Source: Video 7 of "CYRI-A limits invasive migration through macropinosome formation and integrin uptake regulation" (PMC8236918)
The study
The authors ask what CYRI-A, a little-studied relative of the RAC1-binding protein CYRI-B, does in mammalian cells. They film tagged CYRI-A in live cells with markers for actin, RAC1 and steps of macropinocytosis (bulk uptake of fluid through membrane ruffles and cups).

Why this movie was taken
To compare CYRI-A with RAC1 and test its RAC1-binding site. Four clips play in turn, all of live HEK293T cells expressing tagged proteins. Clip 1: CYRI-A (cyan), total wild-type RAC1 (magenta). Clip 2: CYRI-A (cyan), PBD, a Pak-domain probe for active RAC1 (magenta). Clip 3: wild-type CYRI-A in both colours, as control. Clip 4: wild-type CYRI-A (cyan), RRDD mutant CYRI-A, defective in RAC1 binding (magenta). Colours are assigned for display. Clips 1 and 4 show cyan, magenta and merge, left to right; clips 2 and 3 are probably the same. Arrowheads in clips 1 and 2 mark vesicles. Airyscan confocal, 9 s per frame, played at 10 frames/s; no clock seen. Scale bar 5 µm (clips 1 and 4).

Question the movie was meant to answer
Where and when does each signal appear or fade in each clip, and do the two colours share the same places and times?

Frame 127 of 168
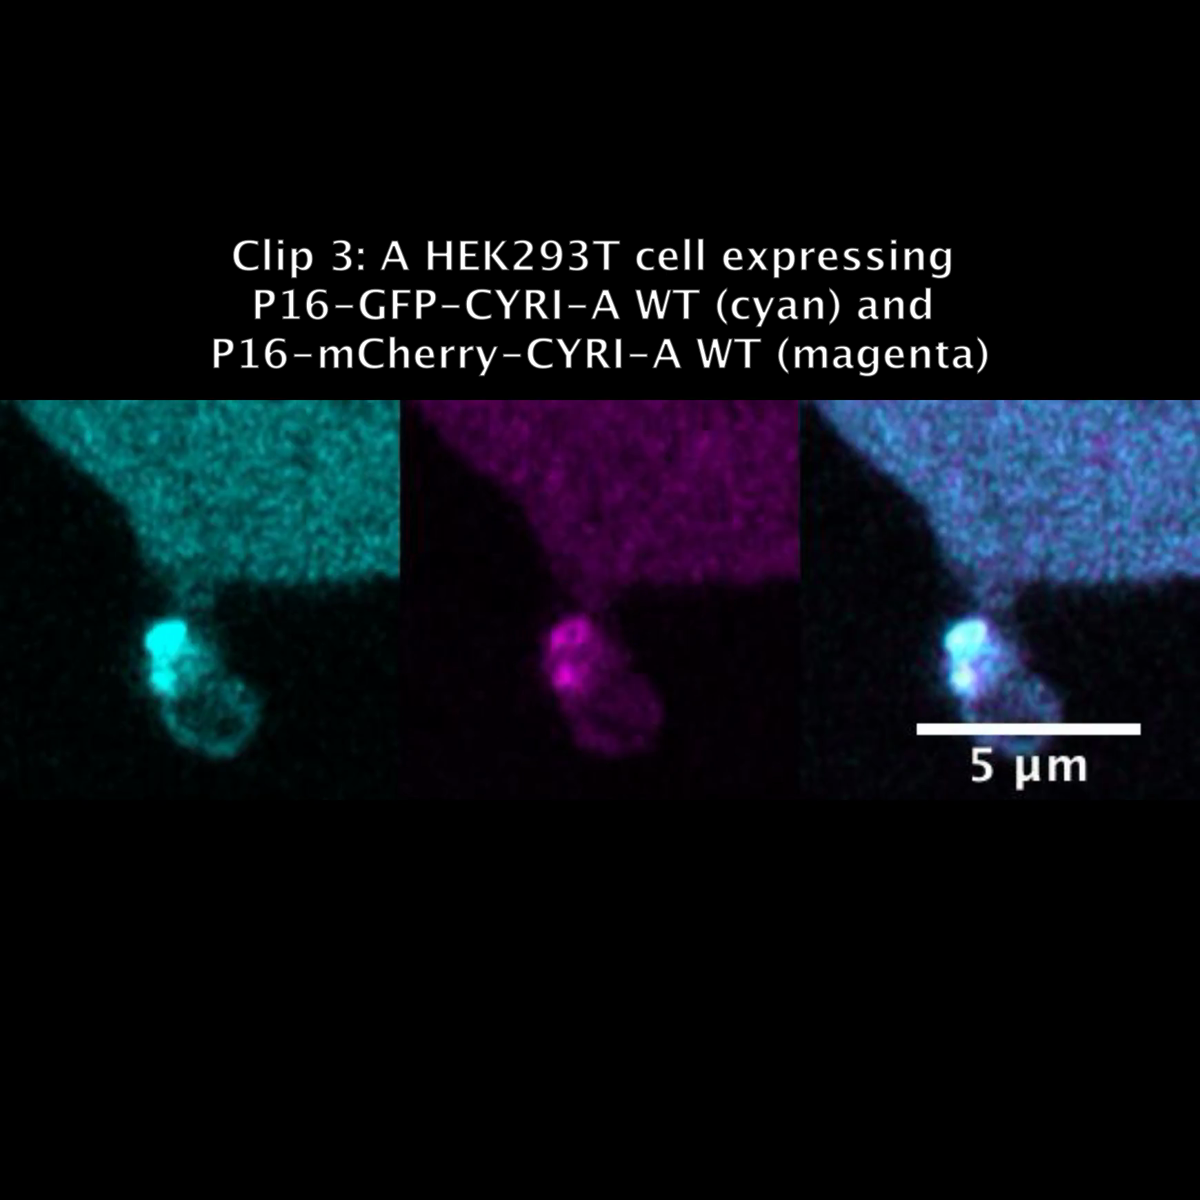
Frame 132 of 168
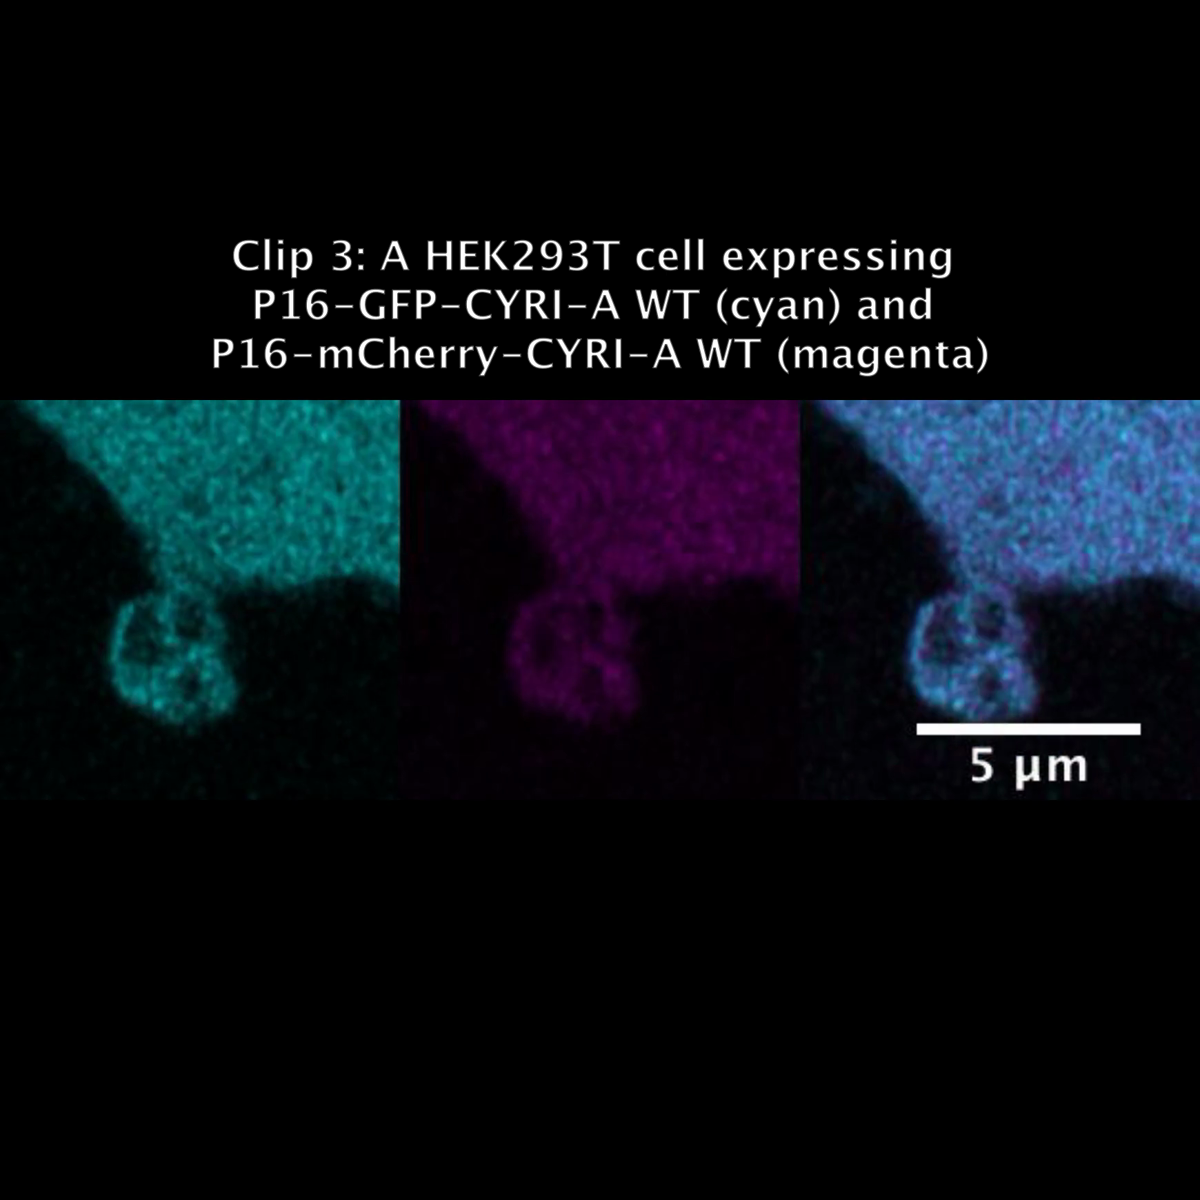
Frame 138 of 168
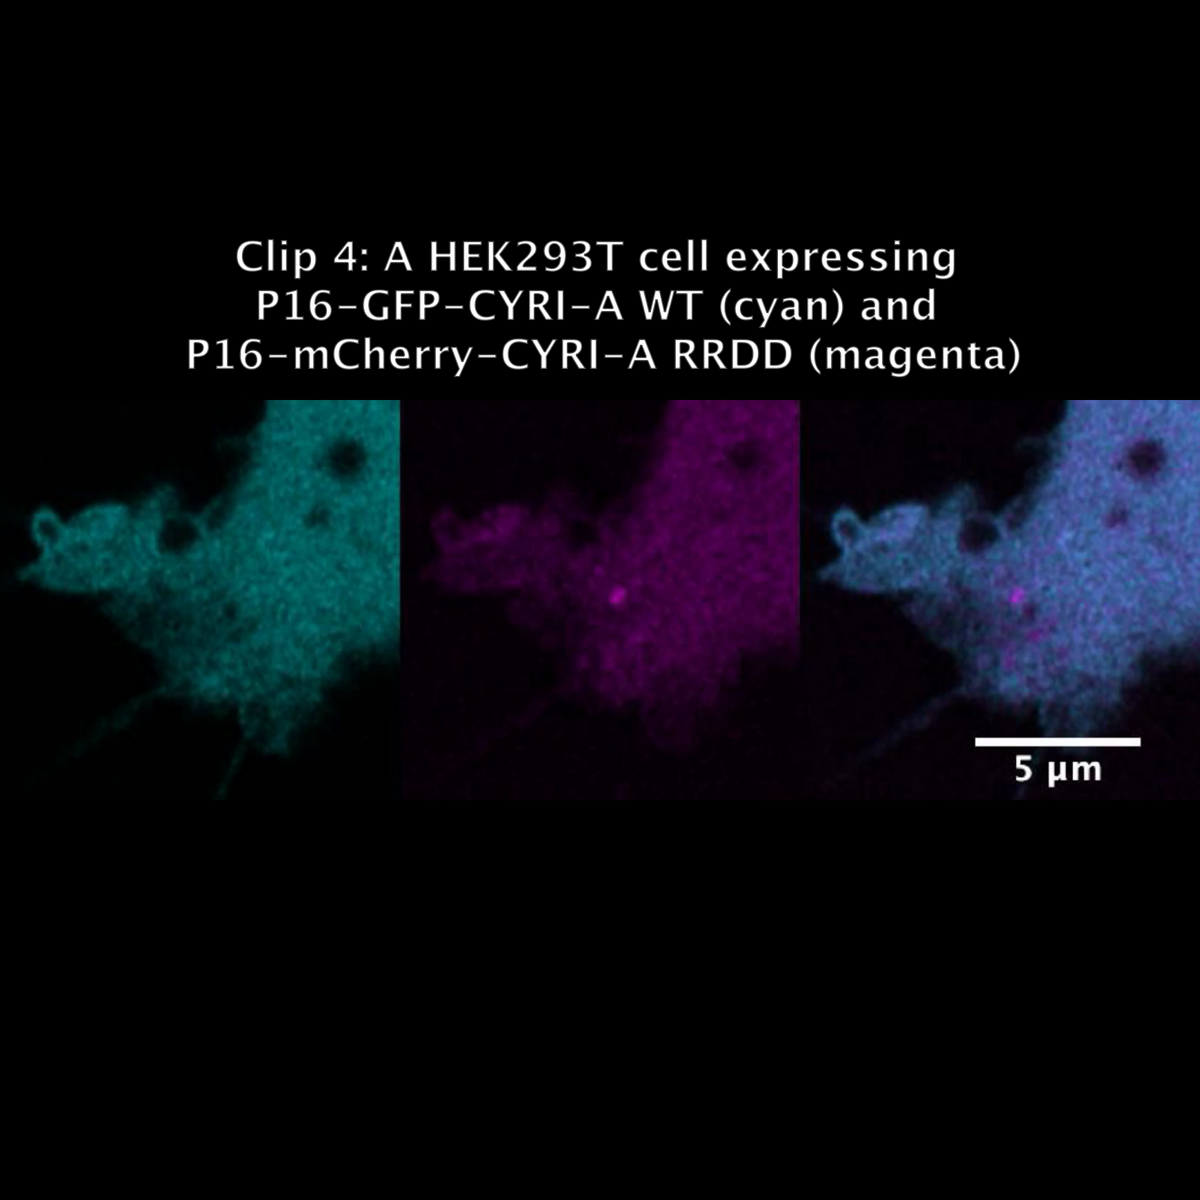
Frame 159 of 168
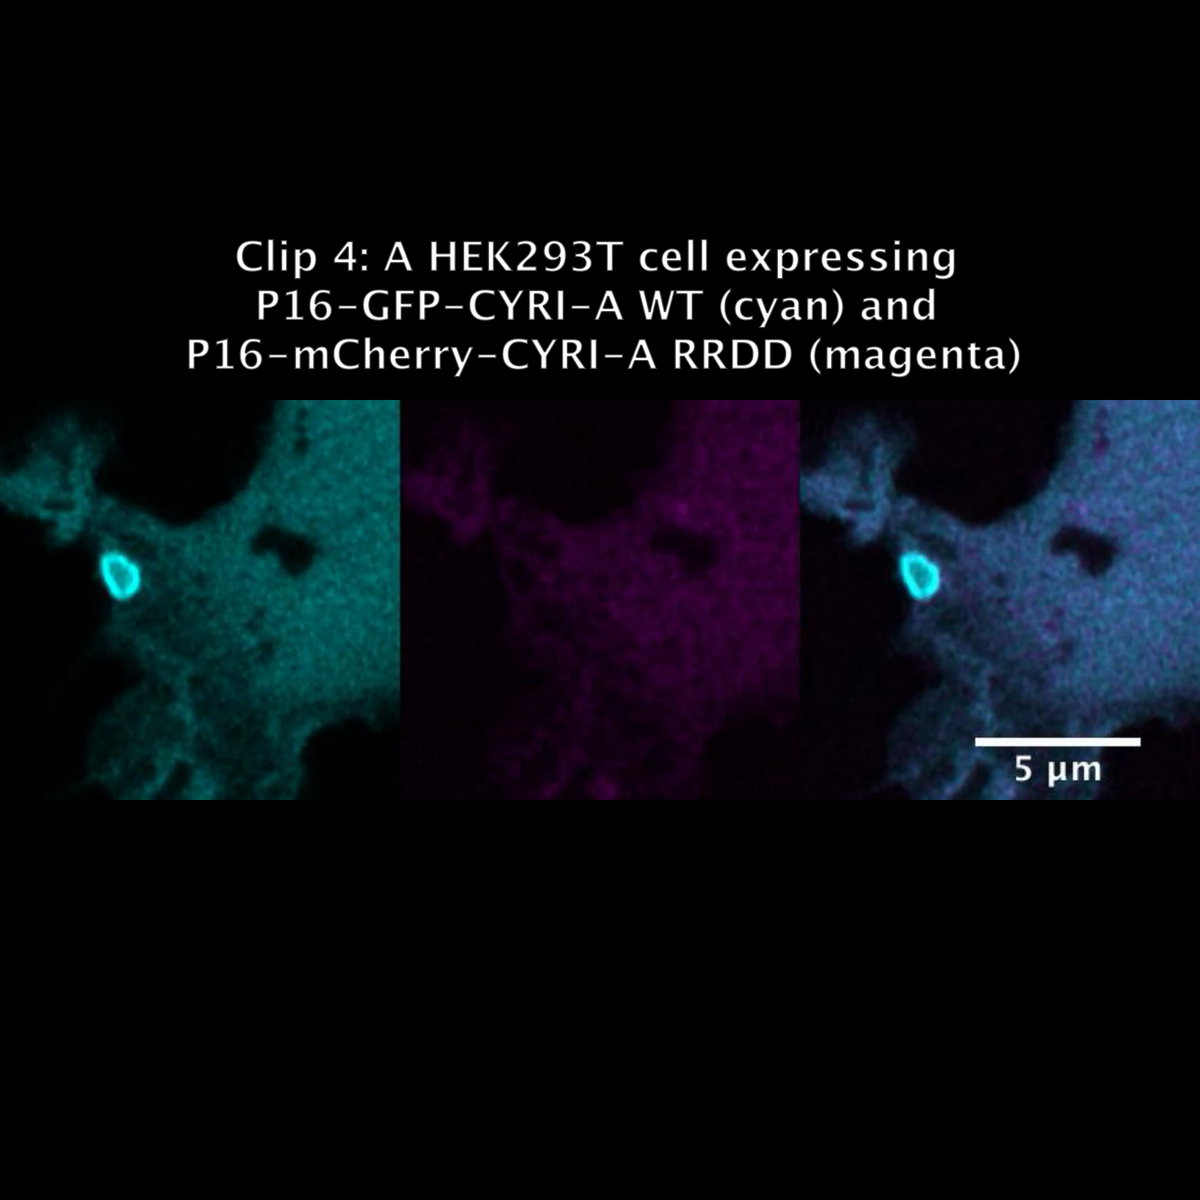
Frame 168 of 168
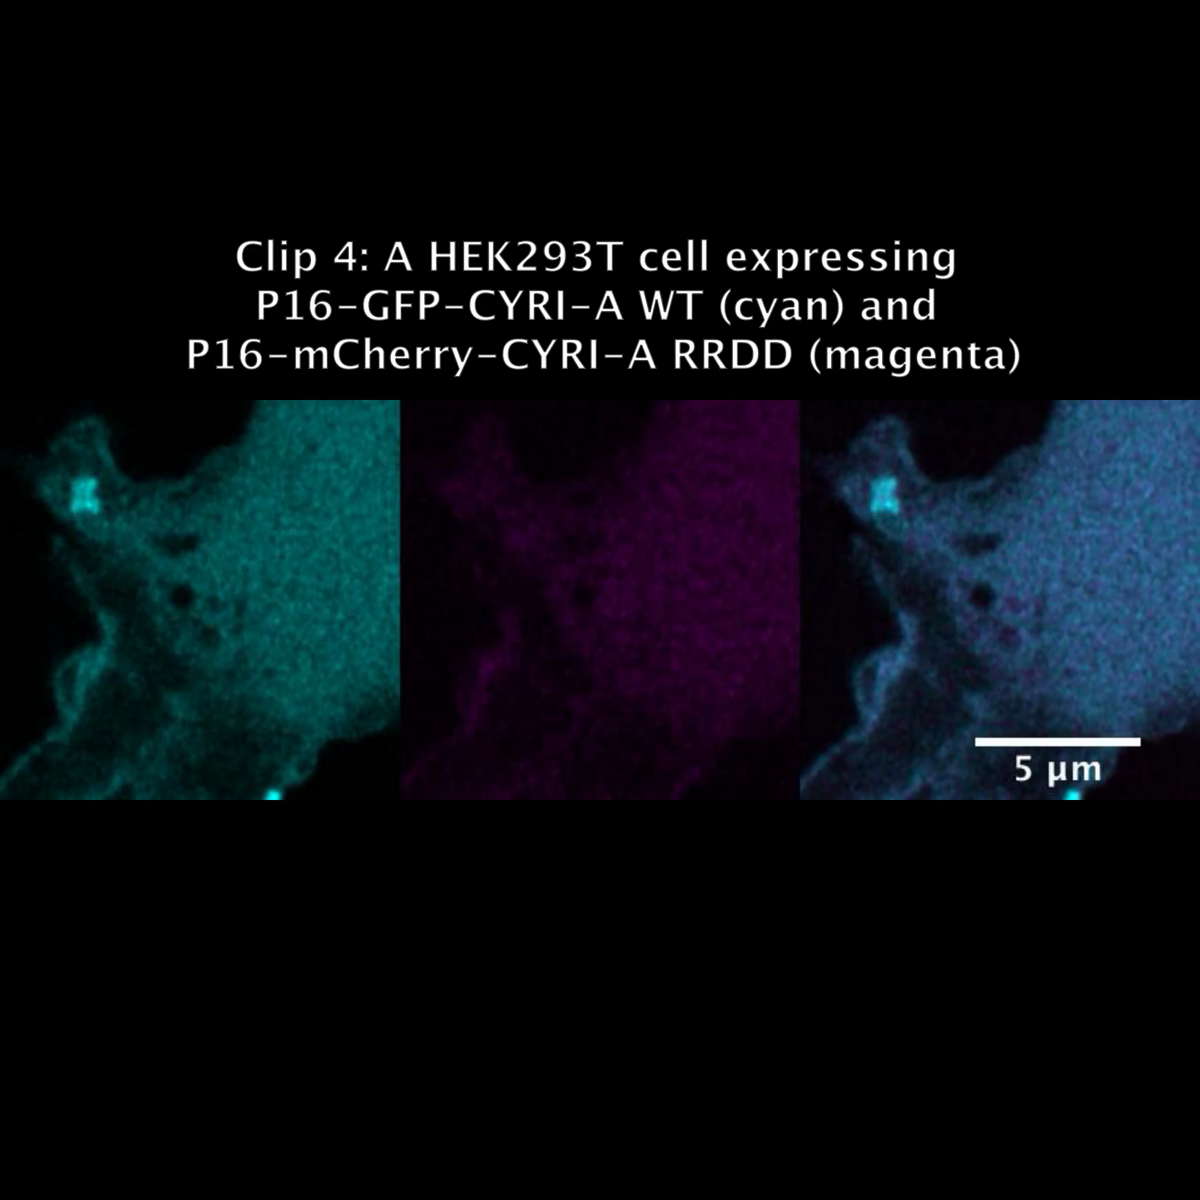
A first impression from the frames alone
One macropinosome loads, sheds and reloads CYRI-A while its RRDD signal never rises. Seen: wild-type CYRI-A rings the compartment, falls to background near frame 145 while the lumen stays visible, returns strongly by frames 146-148, and is gone at 149. RRDD stays at cytosolic level through both episodes. Established: actin can be assembled repeatedly ('flashes') on some phagosomes, and PBD shows two pulses on the clip 2 pocket. Inference: the membrane may remain excitable after the first shutdown, with CYRI-A answering each new RAC1 pulse. A one-way maturation model does not predict this. A small loop dents the wall from about frame 144, so contact or fusion with fresh RAC1-rich membrane could also deliver the second pulse.

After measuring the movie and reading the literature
Some engulfed vesicles load CYRI-A more than once
The actin-damping protein CYRI-A can coat an engulfed vesicle, leave it and come back: this was seen on two vesicles in one HEK cell clip and two vesicles in one COS-7 cell, one of them about six times, but what triggers each return was not tested.

What is missing comes first. No reloading vesicle here carries a RAC1 probe, so the cause is untested. The control in CYRI-depleted cells was uninformative: a detector that found both known vesicles in Video 4 found none to follow there. There is no 3D imaging.

When a cell swallows fluid, RAC1 and actin build the cup, then CYRI-A appears and is thought to shut the machinery down. The source paper describes one pass per vesicle. The first reader saw a vesicle that loads twice, and that observation holds. In clip 4 the wild-type rim is 1.9 times the flanking cytoplasm at frame 143, about 1.15 at 145, 1.8 at 147 and 1.27 at 149, while RRDD never exceeds about 1.1. The frames are in order, the lumen persists, and haze in the lumen centre drops with the rim. A second vesicle goes on, off, on at 155, 156, 157; Fig. 6I skips the dark frame.

A one-frame dip in one plane is weak alone. Video 4 clip 2 is stronger. In one COS-7 cell with LifeAct, vesicle A has six CYRI-A episodes at every threshold tried, and vesicle B loses and regains CYRI-A twice. In most gaps the lumen is dark and actin rings it while CYRI-A is near cytosolic level, so lost focus cannot explain them. The total is four vesicles in two cells.

Several measurements limit this. Actin clearly leads CYRI-A in two of five returns of A; the rest are ambiguous. B's lag is far longer than A's, and B does not follow A's 160 s rhythm. CYRI-A on B also swings by half with steady actin, so focus matters. One gap of A includes a focus excursion. Clip 4's 9 s gap may be another process. Reloading is not general: the arrowed clip 1 vesicle loads once and a Video 1 case was two neighbours.

The best reading is that recruiting activity can recur on the same compartment and CYRI-A returns. Recurrence of CYRI-A is seen; RAC1 pulses, excitability and CYRI-A's part in each shutdown are inferred. Contact with fresh membrane is not excluded.

The paper's text, and Figs 5, 6 and S3, report actin before CYRI-A and absence of RRDD but only single passes. A later review and a CYRI-B paper, searched by keyword, mention no repeat. Repeated actin on phagosomes is known from memory, so this is a new case of a known kind. The decisive tests are fast 3D imaging with an active-RAC1 probe and counting cycles with and without CYRI proteins.

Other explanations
1. Focus or vertical movement in clip 4 (about 20%). For: single plane, one-frame dips, CYRI-A swings on vesicle B with steady actin, small RRDD lumen change at 145. Against: lumen persists with similar area, no plane jump outside the vesicles, lumen haze falls with the rim. Does not explain the COS-7 gaps with LifeAct rings.
2. Fresh RAC1-rich membrane delivered by contact or fusion (about 15%). For: a loop touches the clip 4 vesicle at 140-142 and a dent remains through 144-148; small vesicles touch the COS-7 ones. Against: the dent is present before, during and after the dip. Not excluded.
3. Two compartments crossing the section (about 5%). For: it happens; in Video 1 clip 1 the ring at 31-35 is a neighbour of the vesicle ringed at 24-26. Against in clip 4: continuous position, area and notched outline.
4. Frame disorder, splice, bleaching or scaling (<1%): excluded.

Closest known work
NEAREST OPENED: PMC8236918 (the source): same proteins, same actin-then-CYRI-A order, one pass per event. Left as new: the same vesicle loading CYRI-A more than once.
PMC10212538 (CYRI review 2023; opened by keyword): transient CYRI-A and a hypothesised RAC1-CYRI feedback loop; no repeated recruitment in the passages returned; warns that the internally tagged constructs' dynamics need confirmation.
PMC11219039 (CYRI-B, eLife 2024; opened by keyword): the words for cycling, flashing or transience returned only a PCR protocol; different paralogue.
Abstracts only: PMC2920849 (actin around Cryptococcus phagosomes); PMC3260314 (two PtdIns(3)P waves on worm phagosomes).
From memory, not found by search and not read: repeated actin cycles on epithelial phagosomes (Yam and Theriot, 2004). If as recalled, repeated actin on internal compartments is a known kind and CYRI-A's repeat is a new instance.

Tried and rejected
Frame misordering: rejected. Automatic tracking of frames 138-140 and 145 failed; hand-limited windows used. Video 1 frames 24-35: two neighbouring vesicles; frames 1-9 too crowded. Video 7 clip 1: arrowed vesicle loads once; fusing compartments at 18-28 cannot be assigned. A strict 160 s rhythm and a fixed 18 s lag: dropped after measuring vesicle B and the single cycles of A. CYRI-depleted control: the first detector run picked scale bars and text even in the positive control, so it was discarded; the repeat found A and B in Video 4 but no actin-ringed vesicle in the depleted cell, so it neither supports nor opposes.

